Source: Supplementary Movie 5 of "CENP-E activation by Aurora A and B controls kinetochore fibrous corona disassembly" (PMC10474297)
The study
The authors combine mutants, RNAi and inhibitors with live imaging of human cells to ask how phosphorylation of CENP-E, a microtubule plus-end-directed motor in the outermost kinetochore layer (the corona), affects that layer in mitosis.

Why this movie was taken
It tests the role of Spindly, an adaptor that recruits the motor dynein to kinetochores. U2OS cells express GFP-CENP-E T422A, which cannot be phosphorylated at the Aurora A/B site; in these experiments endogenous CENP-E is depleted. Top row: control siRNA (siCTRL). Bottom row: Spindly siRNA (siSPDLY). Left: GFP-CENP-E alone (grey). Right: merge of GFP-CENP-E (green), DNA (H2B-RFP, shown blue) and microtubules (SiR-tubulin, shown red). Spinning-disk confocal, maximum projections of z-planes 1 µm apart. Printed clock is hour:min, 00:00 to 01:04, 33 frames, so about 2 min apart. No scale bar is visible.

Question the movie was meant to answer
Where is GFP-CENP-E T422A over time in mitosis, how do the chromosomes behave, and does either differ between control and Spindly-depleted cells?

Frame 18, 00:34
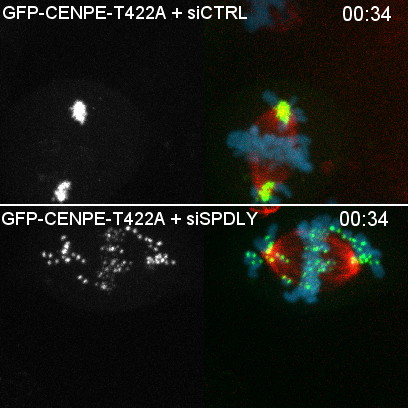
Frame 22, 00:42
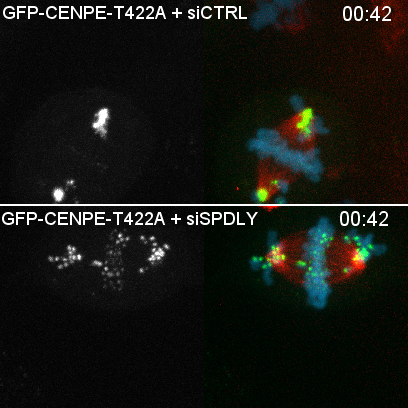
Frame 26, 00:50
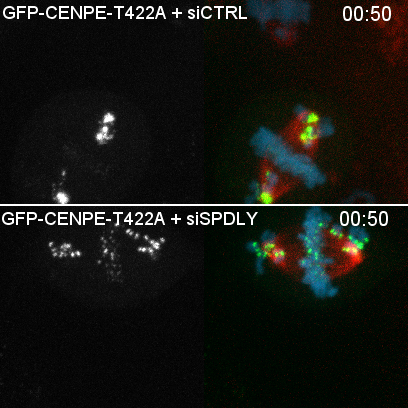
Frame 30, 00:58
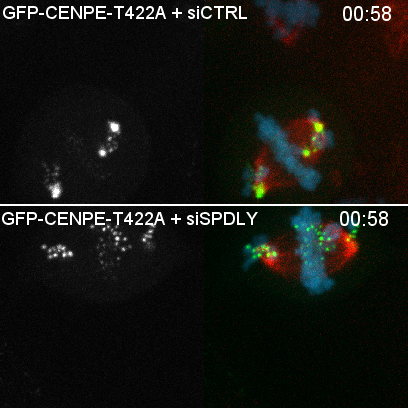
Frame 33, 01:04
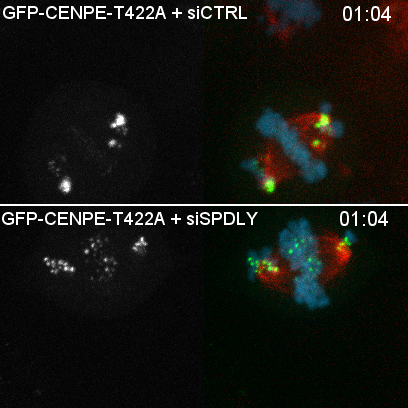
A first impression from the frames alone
Polar chromosomes leave one pole as a group after nearly an hour, rather than independently. Seen: many chromosomes sit at this pole from about 00:22. A few leave singly, then between about 00:52 and 00:58 much of the remaining group crosses the half-spindle together, bright kinetochores ahead and H2B-RFP trailing, and merges with the plate by 01:00-01:02. Inference: retained CENP-E predicts piecemeal walking, so a burst suggests a shared gate, such as a new stable bundle used by several kinetochores, physical entanglement, spindle reorientation giving access, or a regional change in kinase activity near the pole.

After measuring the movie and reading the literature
Late wave of stranded chromosomes leaves one pole
In one human cell lacking Spindly, most chromosomes stranded at one of its two spindle poles crossed to the middle over about 10-15 minutes, strung out in two streams; with so few chromosomes in a single cell, this clustering is within what chance could give.

The test that matters, departure times of single chromosomes in 3D across many cells, cannot be run: there is one cell, and one of its two poles shows the event. No other movie opened has this condition without an inhibitor.

In this cell, which lacks the dynein adaptor Spindly and carries non-phosphorylatable CENP-E, several chromosomes wait behind each pole while the rest form a plate. The first reader noticed that late in the movie one pole empties "as a group". In coordinates fixed to the two poles the movement is real: DNA at the right pole holds at 14-16% of the total from 00:38 to 00:48, then drops to about 2% by 01:00, while DNA and CENP-E signal rise in the half-spindle and then pass into the plate. The left pole barely changes, and a stable pole-to-pole distance argues against gross tilt. The clock hides part of the pole at 00:54-00:58, but the pole is still nearly empty as it moves clear.

The "group" is looser than described. Kinetochores begin leaving at 00:46-00:50, run in two files on different paths several minutes apart, with a trailing DNA mass. By eye, four to five chromosomes move and two to three stay; automatic counting failed to confirm this. Earlier departures were not all single: both poles lost a comparable share of DNA at 00:28-00:36.

Does this need a shared gate? With 6-12 chromosomes leaving independently over 26-36 minutes, such a cluster arises somewhere with probability 0.13-0.94, depending on assumed count and window. The step from burst to gate is therefore not supported. It is not excluded: the simulation ignores two facts against chance, the ten-minute pause and the contrast between poles (0.011 against 0.001 of the DNA per minute). A turn of the spindle accompanies the event and might help. What makes each chromosome leave is untested.

Two cells with the same genotype plus CENP-E inhibitors, one per drug, keep polar chromosomes to 90 minutes by eye; measuring them failed. The control cell here shows polar masses moving off its upper pole without reaching the plate.

The paper shows this cell at 00:40 and 01:00 in Fig. 3a, where the emptier pole is visible without comment. The nearest later study, with the same CENP-E T422A line, reports late congression, and asynchronous starts when CENP-E is perturbed (PMC12540835); a companion shows a pole releasing chromosomes after centriole displacement (PMC12540731). The best reading, at about 55%, is ordinary delayed congression, loosely clustered in time; only the one-cell example with Spindly loss is left as new.

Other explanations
1. A pole-level gate, such as lower Aurora A/B activity near that pole or centriole displacement; about 15%. For: one pole only, after a pause; in another study congression began almost at once after centriole displacement in all cases seen (PMC12540731). Against: no visible break-up of the pole's tubulin, clustering within chance, 2-3 chromosomes stay. Needs kinase and centriole markers; none here.
2. Spindle turning or rolling that gives polar chromosomes access to spindle fibres; about 15%. For: the axis turns about 17 degrees from frame 24 to 33 and the plate widens at the end. Against: departures start before most of the turn; the left pole shares the in-plane turn and keeps its chromosomes. Roll about the long axis cannot be tested in a projection.
3. Pure projection artefact from z-tilt; under 5%. Stable pole separation limits tilt, and the material merges with the plate.
4. Shared stable bundle or entanglement; about 5%. Two files argue against a single track, but the trailing DNA mass is not resolved.
The remaining 5-10% is left to causes I did not consider. A need for CENP-E motor activity is untested: two inhibitor-treated cells failing to empty fit it, but that is one cell per drug, by eye, and my measurement of them failed.

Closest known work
Nearest: PMC12540835 (opened in passages). Same T422A U2OS line; polar chromosomes congress late without CENP-E activity (most within 3 h, RPE-1 data), starts are asynchronous, and movement after initiation does not depend on CENP-E. Same: late departure after a long stay at the pole. Differs: no T422A + siSPDLY combination in the passages read; Spindly loss was tested on inhibitor washout in RPE-1, where it lowered the share congressing.
PMC12540731 (opened in passages): centrioles/Aurora A restrain congression; it begins right after centriole displacement in CENP-E-perturbed cells. Same: a single pole can release its chromosomes. Differs: no Spindly loss in the passages read; no centriole event can be seen here.
PMC4282051 and PMC9101661 (abstracts only, not opened): routes by which polar chromosomes congress.
Left as new: only that one T422A cell lacking Spindly does this late, at one pole, in two files.

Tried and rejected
First two automatic pole finders lost the left pole in many frames, so their numbers were discarded; the third gave 84-94 px pole separation in all frames 12-33. Automatic kinetochore linking took clock digits for spots, so its spot counts (for example 12-19 'bright' spots at the right pole, with no clear fall) are not used; they do not confirm the by-eye count. Spindle fits in the inhibitor-treated cells failed (collapsing lengths, one pole missed); their GFP numbers fall over time but are unusable, so those cells are judged by eye only. Gross tilt, bleaching and duplicated frames were considered and rejected as explanations.

